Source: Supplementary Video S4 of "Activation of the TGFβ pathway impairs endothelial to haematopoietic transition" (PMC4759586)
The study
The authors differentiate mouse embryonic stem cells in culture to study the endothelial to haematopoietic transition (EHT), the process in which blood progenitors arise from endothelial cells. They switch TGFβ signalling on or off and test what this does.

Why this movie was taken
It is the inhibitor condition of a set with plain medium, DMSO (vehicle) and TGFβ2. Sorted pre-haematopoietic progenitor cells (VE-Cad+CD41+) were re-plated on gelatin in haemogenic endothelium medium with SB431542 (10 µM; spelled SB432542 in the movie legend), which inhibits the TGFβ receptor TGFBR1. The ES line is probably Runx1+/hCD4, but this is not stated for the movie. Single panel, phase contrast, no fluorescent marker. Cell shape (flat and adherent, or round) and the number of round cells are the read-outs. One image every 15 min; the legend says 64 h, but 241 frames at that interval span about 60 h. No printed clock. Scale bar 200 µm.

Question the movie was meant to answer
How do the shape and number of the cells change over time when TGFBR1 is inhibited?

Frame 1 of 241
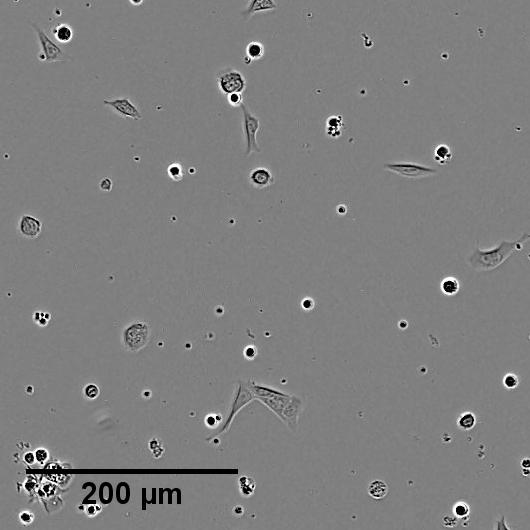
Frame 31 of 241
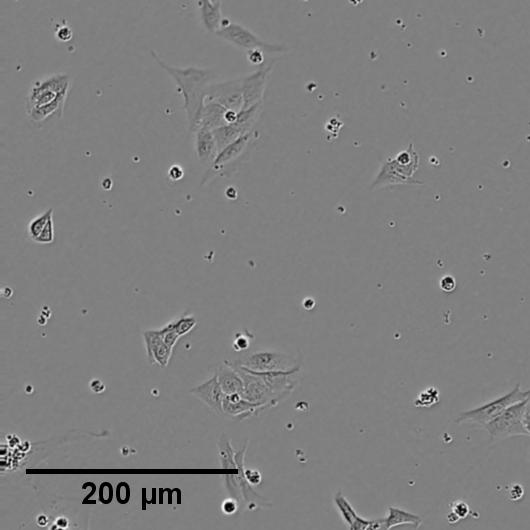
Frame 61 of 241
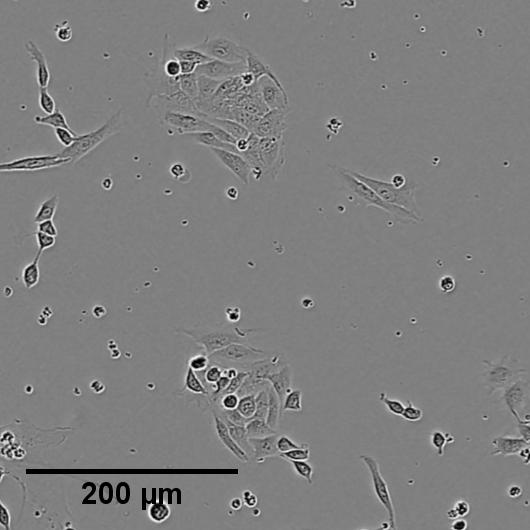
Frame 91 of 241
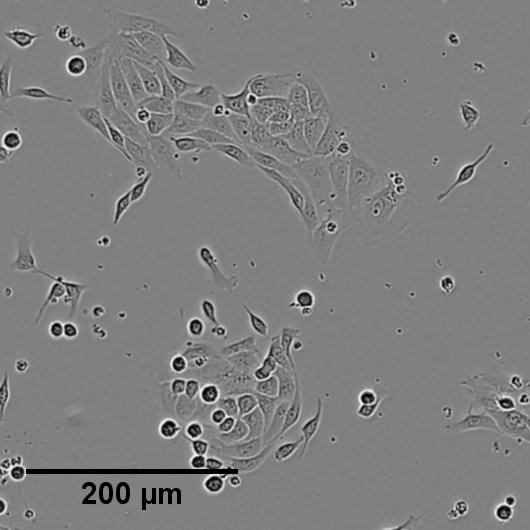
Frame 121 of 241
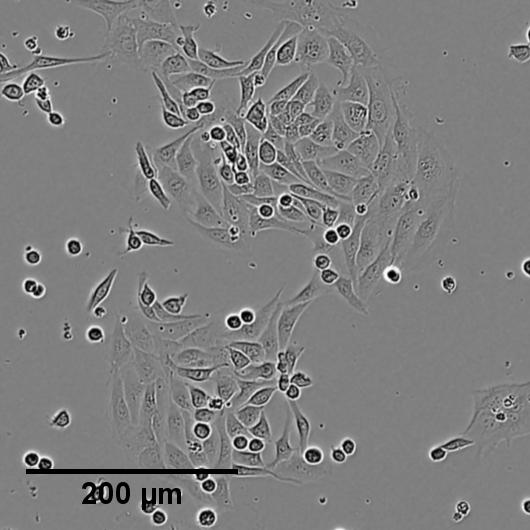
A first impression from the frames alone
First lasting round cells may be daughters that fail to re-spread after division. Seen: most early divisions end with both daughters flattening within 15-30 min. The margin cell that cleaves at about 13.25 h differs: one daughter stays round and the other is a short spindle that probably rounds later. By frames 90-91 several compact cells in and around the same colony lie as side-by-side doublets, few of which were present at frame 83. Inference: mitotic exit, when adhesions must be rebuilt, could be where some cells enter the EHT. Round cells would then appear as sister pairs rather than by single flat cells peeling off. The margin cell was already dark and poorly spread before dividing, so division may only reveal an earlier commitment.

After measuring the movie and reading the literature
One daughter stayed round; nearby pairs flattened again
In one colony, 1 of 8 scored divisions left a daughter that stayed round, and its mother was already dark and rounded; in the other 7, including all four in-sheet pairs seen at frames 90-95, both daughters flattened again within about an hour.

The question is whether cells enter the round, blood-like state because a daughter fails to flatten after division. Fate and cause cannot be tested here: there is no marker and no mitotic block.

The founding case is real. A cell on the left margin of the lower colony rounds and cleaves at frame 54. One daughter never flattens and divides, still round, at frame 83. Its sister is tapered for 45 min, rounds at about frame 58, briefly deforms, and divides while round at frame 85. Both sisters thus round within about an hour.

The mother was not a typical sheet cell. Followed back by eye, it belongs to a dark, refractile group outside the colony at frames 26-38 that reached its margin at about 39-41. It was rounded for over an hour before cleaving. Division may only have revealed an earlier state; that is inference.

The doublets do not support the claim. In this colony, 8 divisions of cells not already lastingly round could be scored over frames 54-97. In 7 of 8 both daughters re-spread within about an hour, including all four in-sheet divisions at frames 90 and 95, whose mothers are seen rounded in the sheet one frame earlier. Two divisions beside the scale bar could not be scored, and one may have left round daughters.

Of 10 hand-scored entries to the round state between frames 54 and 122, 2 occur at cytokinesis: the founding daughter and, less surely, a daughter of a flat cell dividing at frame 116. The other 8 were spread or tapered in between, and some switched between round and spindle. Several later round pairs come from mothers already round, for example at frame 98 (mother round from 88) and frame 112 (from at least 107). Part of the growth in round pairs is therefore round cells multiplying.

Evidence against this reading: 6 of the 10 entries lie at or within 90 min of a division, three of the others have short followed histories, and a DMSO cell also rounds, divides and leaves a round daughter. A permissive window after division is not excluded. But the two measured cycles are only 7-8 h, scoring was not blind, and chance was not tested.

Fig. 3 and Supplementary Figs S4 and S5 show counts, layout and populations, not lineages. The nearest opened paper shows, in human cells, that a nocodazole block prevents EHT. Verdict: one valid case, doublets that were mostly passing mitoses, and a general claim the movie does not support.

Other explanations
1. Failure to re-spread at mitotic exit is the main gate (first reader): about 10%. For: 2 of 10 entries (A, f116) and one DMSO cell. Against: 1 of 8 scored divisions, and A's mother was already rounded for over an hour.
2. A permissive window of about 1.5 h after division in primed cells: about 20%, can coexist with the main account. For: 6 of 10 entries. Against: A and B cycle in about 7-8 h, so young cells are common by chance; choice of tracks was not blind, and newborn cells are small and dark, so favoured by the detector. Not tested statistically.
3. Random contact makes the doublets: true for f75; not for the f90 and f95 pairs, whose rounded mothers are visible one frame earlier.
4. Dying cells scored as round: true of a remnant near B's daughters at f98; not of A, which divides.

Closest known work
Nearest opened: PMC7329542, human PSC EHT. HPC clusters are in S/G2/M, endothelial cells mainly G1, and 48 h nocodazole prevents clusters and round RUNX1+ cells. Same: links cell cycle to EHT; the population form of the proposed block was done. Differs: human, and the passages read do not follow single cells through cytokinesis. Left as new: only the timing of rounding relative to a cell's own division, here one clear case plus weak ones.
PMC5469869 (passages opened): mouse AGM Fucci; slow cycling at the cluster base, faster apically. Agrees with proliferation after emergence; no live tracking.
PMC4805691 (passages opened): review; p27/G1 control of specification, and ES-derived endothelial sheets giving floating round cells on live imaging.
PMC4993433 (passages opened): review; RUNX1-GFI1/GFI1B-LSD1 drives round morphology; cites Eilken 2009 and Kissa and Herbomel 2010, not opened.
PMC4696517 (abstract only): MDCK daughters return to confinement after mitosis.

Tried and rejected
Pair counting as a test of sisterhood: misses pale doublets and cannot separate sisters from contacts. Automatic track starts as births: tracks break at divisions and colony jumps, so starts were checked by eye. Upper colony: looked at but not counted, so not used as a count. Merging of B's daughters (f86 two cells, f87 one large): overlap or failed cytokinesis, left open. A significance test for post-division timing was not run: 10 unblinded entries.

